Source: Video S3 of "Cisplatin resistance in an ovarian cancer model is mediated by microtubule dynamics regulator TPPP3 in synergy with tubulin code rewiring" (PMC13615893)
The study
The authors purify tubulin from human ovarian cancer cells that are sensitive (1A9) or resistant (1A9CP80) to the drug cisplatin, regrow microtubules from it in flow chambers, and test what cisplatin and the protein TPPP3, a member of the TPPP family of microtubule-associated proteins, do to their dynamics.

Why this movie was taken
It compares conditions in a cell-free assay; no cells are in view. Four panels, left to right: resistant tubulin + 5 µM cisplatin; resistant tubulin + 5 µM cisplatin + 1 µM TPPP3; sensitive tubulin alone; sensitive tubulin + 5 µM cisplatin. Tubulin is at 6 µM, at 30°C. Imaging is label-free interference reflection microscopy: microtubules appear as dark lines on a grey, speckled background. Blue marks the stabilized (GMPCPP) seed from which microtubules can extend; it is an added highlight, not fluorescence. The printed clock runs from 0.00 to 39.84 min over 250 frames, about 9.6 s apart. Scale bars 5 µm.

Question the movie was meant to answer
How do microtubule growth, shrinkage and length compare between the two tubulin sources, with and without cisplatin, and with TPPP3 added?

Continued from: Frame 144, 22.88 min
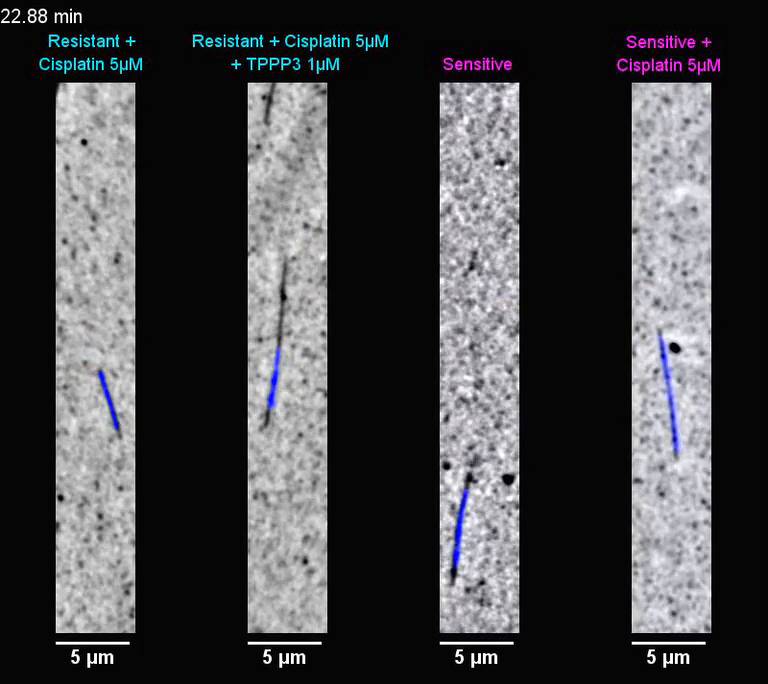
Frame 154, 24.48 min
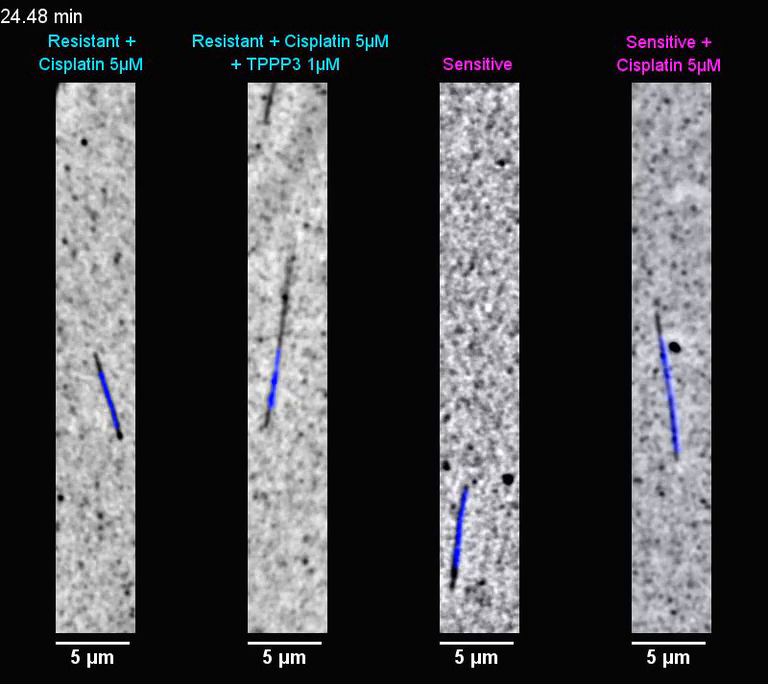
Both cisplatin-only microtubules restart as the drug-free sensitive collapse finishes, so the lag before regrowth ends even with cisplatin present. Sensitive tubulin with cisplatin adds fairly steadily, from a trace to about 1.5 µm at roughly 0.8 µm/min. Resistant tubulin begins extending around 23.1 min and reaches about 1.3 µm at close to 0.9 µm/min, while its opposite end gains a short stub. These rates are no slower than drug-free growth earlier, suggesting that cisplatin leaves tubulin addition largely intact; any effect on how long the GTP cap lasts remains to be tested by these new extensions.

Drug-free sensitive tubulin loses its last micrometre by 23.20 min, down to the GMPCPP seed, so no rescue occurred. That end then shows no clear regrowth for most of a minute and only a faint short stub by 24.48 min, so delayed templated nucleation does not require cisplatin. Its opposite stub survives and lengthens slightly to about 1.5 µm.

With TPPP3, the leading lattice keeps growing rather than pausing and reaches about 7 µm by 24.0 min; its outer part then loses contrast, probably because it has lifted from the glass, so the 24.48 min image understates its length.

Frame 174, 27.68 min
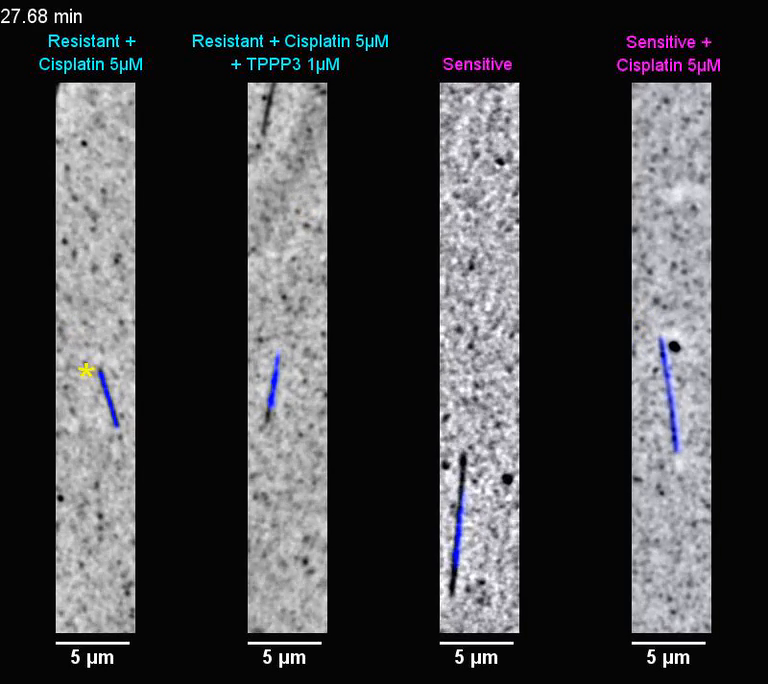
Catastrophe ends growth in all three cisplatin conditions, so the restarts seen earlier proved brief, while drug-free sensitive tubulin re-enters growth. Resistant tubulin with cisplatin extends to about 2.7 µm at roughly 0.9 µm/min, then both of its ends are lost between 26.08 and 26.40 min, and a tiny stub fails soon after. Sensitive tubulin with cisplatin reaches nearly 2 µm and is bare by 25.44 min; a trace near 25.8 min and a stub of about 0.8 µm near 27.1 min then fail in turn, and its opposite stub is largely lost near 26.5 min. Near-normal elongation followed by early collapse fits caps failing sooner, rather than blocked tubulin addition.

With TPPP3, the extension reaches nearly 9 µm, still present at 26.72 min, before falling to about 1 µm by 27.04 min, or some 25 µm/min. TPPP3 thus accompanies longer growth without evidently braking disassembly. Its opposite stub drops by about half a micrometre near 27.1 min but stops short of the seed, so loss at that end may have been rescued.

After its delay, drug-free sensitive lattice regrows to about 2.5 µm at roughly 0.65 µm/min, and its opposite end gains about half a micrometre.

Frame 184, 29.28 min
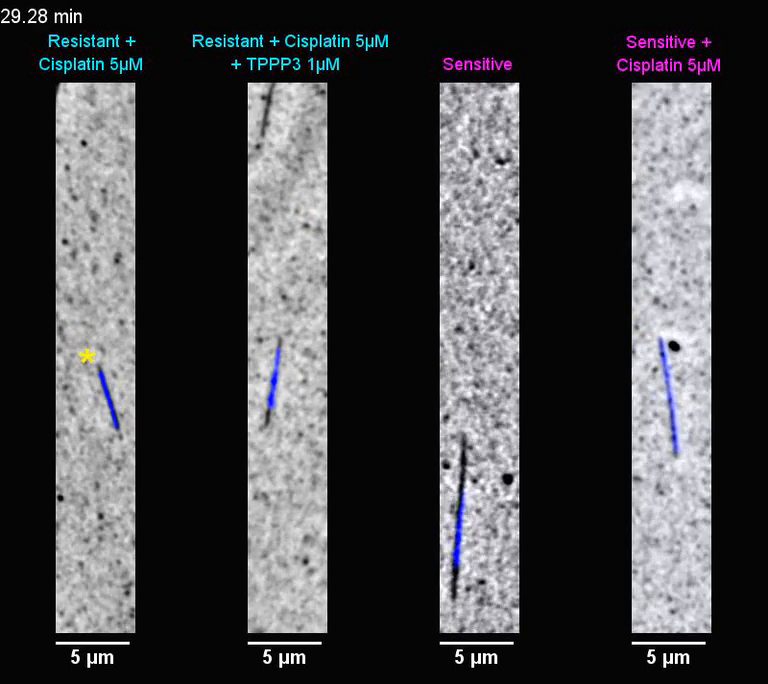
Only the drug-free sensitive microtubule sustains elongation of a long lattice. Its leading extension lengthens from about 2.6 to 3.7 µm, near 0.7 µm/min, so its GTP cap is probably keeping pace with hydrolysis. The opposite stub holds near 2 µm.

Sensitive tubulin with cisplatin repeatedly starts and fails. A stub under about 0.5 µm is gone by 28.16 min, and another, visible around 28.8 to 28.96 min, is lost by 29.28 min. Such small changes approach the speckle limit, but both carry the authors' probable catastrophe mark. The seed therefore still templates assembly, while the nascent lattice probably fails before building a durable cap.

Resistant tubulin with cisplatin shows a similar pattern: its marked leading end has at most a trace at 28.00 min, regrows a stub of roughly 0.7 µm by 29.12 min, and is marked again at 29.28 min as that stub begins to shorten.

With TPPP3, the collapsed end is already re-extending slowly, and about 0.6 µm shows beyond the seed highlight by 29.28 min; the surviving opposite stub lengthens slightly to about 1.2 µm. Growth thus resumes soon after catastrophe with TPPP3, though it starts slowly.

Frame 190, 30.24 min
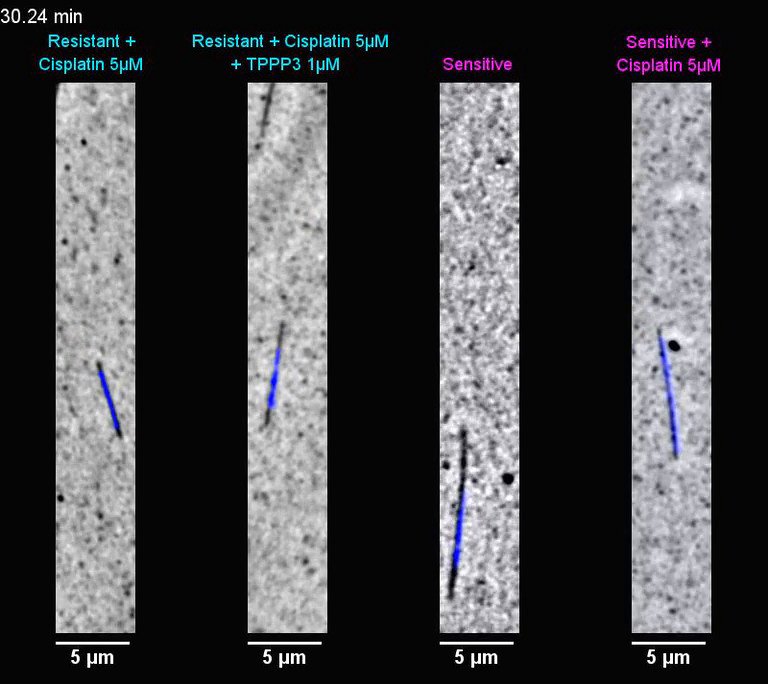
Assembly resumes on all three cisplatin-treated seeds, so the failures just before this reset growth without stopping the GMPCPP lattice from templating it again. With TPPP3, the leading extension lengthens fairly steadily from about 0.6 to 1.7 µm, near 1.1 µm/min, matching its earlier growth phases; its opposite stub stays close to 1.2 µm.

Sensitive tubulin with cisplatin is bare at first, then adds about half a micrometre at its leading end, mostly after 29.76 min. In resistant tubulin with cisplatin, little if any lattice remains at the marked end at 29.44 min, and both ends then gain roughly half-micrometre stubs. Earlier stubs of this size often failed, so whether their caps will last is open.

Drug-free sensitive lattice advances only from about 3.8 to 4.2 µm, slower than before. For now, cisplatin does not prevent restarting, and the drug-free tip is not the fastest grower, which fits an effect on growth duration better than on elongation rate.

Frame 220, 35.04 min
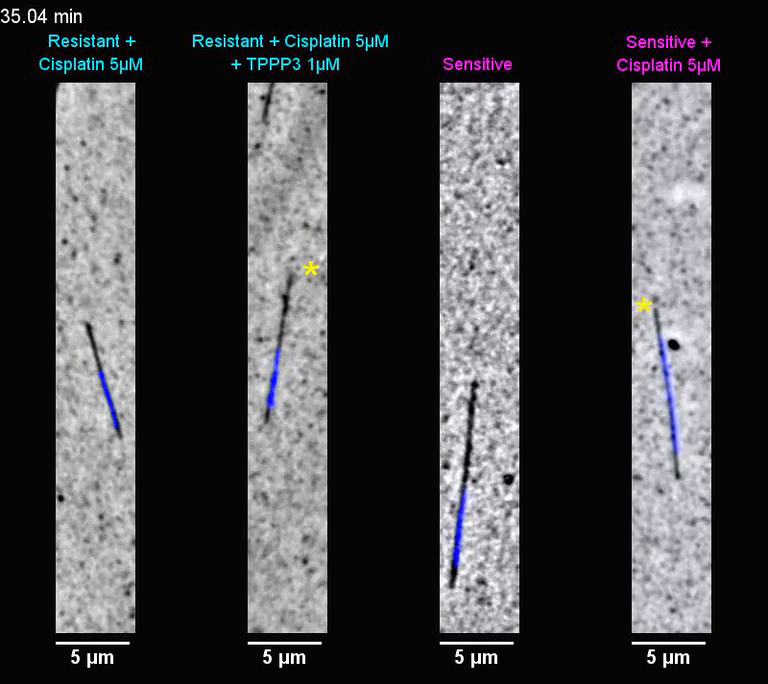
Brief failures give way to sustained assembly, and all four leading ends carry more lattice than before. Both cisplatin-only microtubules first lose new growth: resistant stubs, up to about 1 µm, are gone from both ends by 31.04 min, and sensitive lattice of about 1.4 µm disappears by 31.52 min. Resistant tubulin then elongates to about 3.3 µm at roughly 0.85 µm/min, its longest extension since about 12 min, so cisplatin still permits a durable run. Sensitive tubulin with cisplatin regrows to nearly 2 µm, with about 1.8 µm at its opposite end.

With TPPP3, the extension reaches about 5 µm, slowing between about 31.3 and 32.7 min at the surface speck it met before. This tip and the sensitive cisplatin tip now carry probable catastrophe marks, but no loss is visible yet.

Drug-free lattice grows uninterrupted from about 4.2 to 7.4 µm. Its opposite end drops by over 1 µm near 32.16 min, and the TPPP3 opposite stub drops by about 0.8 µm near 32.6 min. Neither clears to the seed: the drug-free end then roughly holds its length, while the TPPP3 end slowly regrows. Both are probably rescues, so shrinkage at these slower ends can stop within dynamic lattice, unlike the complete losses typical of leading ends.

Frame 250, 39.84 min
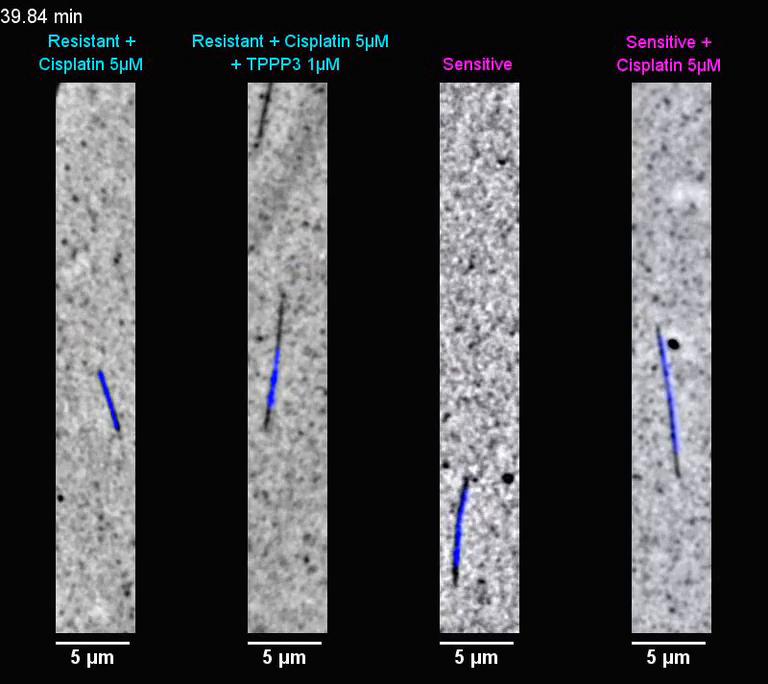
Catastrophe strikes all four leading ends, even where growth had seemed durable. The two ends already marked at 35.04 min fail first: sensitive with cisplatin is bare by 35.36 min and TPPP3 by 35.52 min, and the former then loses over half of its opposite extension, which stops short of the seed and regrows. Resistant lattice with cisplatin reaches about 4 µm, clears by 36.32 min, then loses a 1 µm regrowth. Drug-free sensitive lattice slows to about 0.2 µm/min near 7.8 µm before losing essentially all of it between 37.04 and 37.52 min, at roughly 16 µm/min, so its cap probably eroded as addition slowed.

Recovery differs. TPPP3 lattice regrows to roughly 3 µm at about 0.9 µm/min, near a speck that blurs its tip. Sensitive tubulin with cisplatin regrows to nearly 2 µm and fails once more after 38.56 min; it and drug-free sensitive tubulin carry short new stubs, while the resistant seed ends bare.

Overall, cisplatin-only extensions never clearly exceeded about 4 µm, against about 9 with TPPP3 and 12 drug-free, although drug-free growth was no faster. This fits earlier catastrophe with cisplatin, partly offset by TPPP3, but each condition is one microtubule and drug-free resistant tubulin is absent from this movie.

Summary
Free tubulin from ovarian cancer cells assembles on GMPCPP seeds, which survive while new lattice comes and goes. Growth probably continues while a GTP cap protects the tip; losing it causes rapid disassembly back toward the seed, then a variable wait before regrowth. The caps are inferred, not seen.

Both cisplatin-only microtubules cycle through short extensions and repeated losses. Resistant lattice clears around 4.7, 12.5, 26.3 and 36.2 min, among many other losses; sensitive lattice around 1.4, 8.6, 14.4, 25.2 and 35.2 min. With TPPP3, resistant lattice grows in longer runs, to nearly 9 µm, and collapses only around 5, 14.4, 27 and 35.4 min. Drug-free sensitive lattice fails early, then grows from about 4 min to 12 µm at 21.76 min and shrinks to its seed by 23.20 min. It regrows to nearly 8 µm and collapses again near 37 min. Opposite, probably minus, ends mostly grow more slowly, switch largely independently and sometimes lose only part of their lattice.

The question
Partly. Most leading ends elongate at about 0.5–1.2 µm/min with cisplatin, with or without TPPP3, and at about 0.3–0.8 µm/min in drug-free sensitive tubulin, so faster growth does not explain the longer drug-free lattice. Length differs more: cisplatin-only extensions stay at or below about 4 µm with either tubulin, against nearly 9 µm with TPPP3 and 12 µm drug-free (compare 21.76 min). In 40 min the authors' asterisks mark 19 leading-end catastrophes for resistant and 18 for sensitive tubulin with cisplatin, against four with TPPP3 and three drug-free. This fits cisplatin shortening growth phases and TPPP3 largely offsetting that. Long lattices disassemble at about 16–19 µm/min drug-free and about 25 µm/min with TPPP3; short ones are lost too fast to compare. The two tubulins look similar in cisplatin. Drug-free resistant tubulin is missing here, but a companion movie shows one such microtubule reaching about 16 µm with three marks in 45 min, so the frequent failures are probably not intrinsic to resistant tubulin. One microtubule per condition cannot establish an effect.

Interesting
1. With cisplatin, over half of the marked losses strike lattice no longer than about 1 µm (16.64, 22.24 and 28–29 min). The drug may destabilize young tips instead of hastening their gradual ageing. Confidence is low to moderate, because the smallest stubs approach the speckle limit. Catastrophe frequency against tip age, measured on many microtubules with fluorescent tubulin and vehicle controls, would test this.

2. TPPP3 accompanies long growth, yet its lattice is lost at about 25 µm/min near 26.9 min, with no clear rescue at the leading end. TPPP3 may act on the growing tip without holding GDP lattice together. Confidence is moderate for the fast loss and low for the mechanism. Labelled TPPP3, a dose series and faster imaging would show where it binds and whether it slows shrinkage.

3. Opposite ends lose lattice without clearing to the seed: drug-free near 32.2 min, with TPPP3 near 27.1 and 32.6 min, and sensitive with cisplatin near 35.7 min. Rescue at a stable lattice patch could explain this, and it appears with and without TPPP3. Confidence is moderate that shrinkage stopped early and low for the cause. Polarity-marked seeds and faster imaging would test whether minus ends are rescued more often.

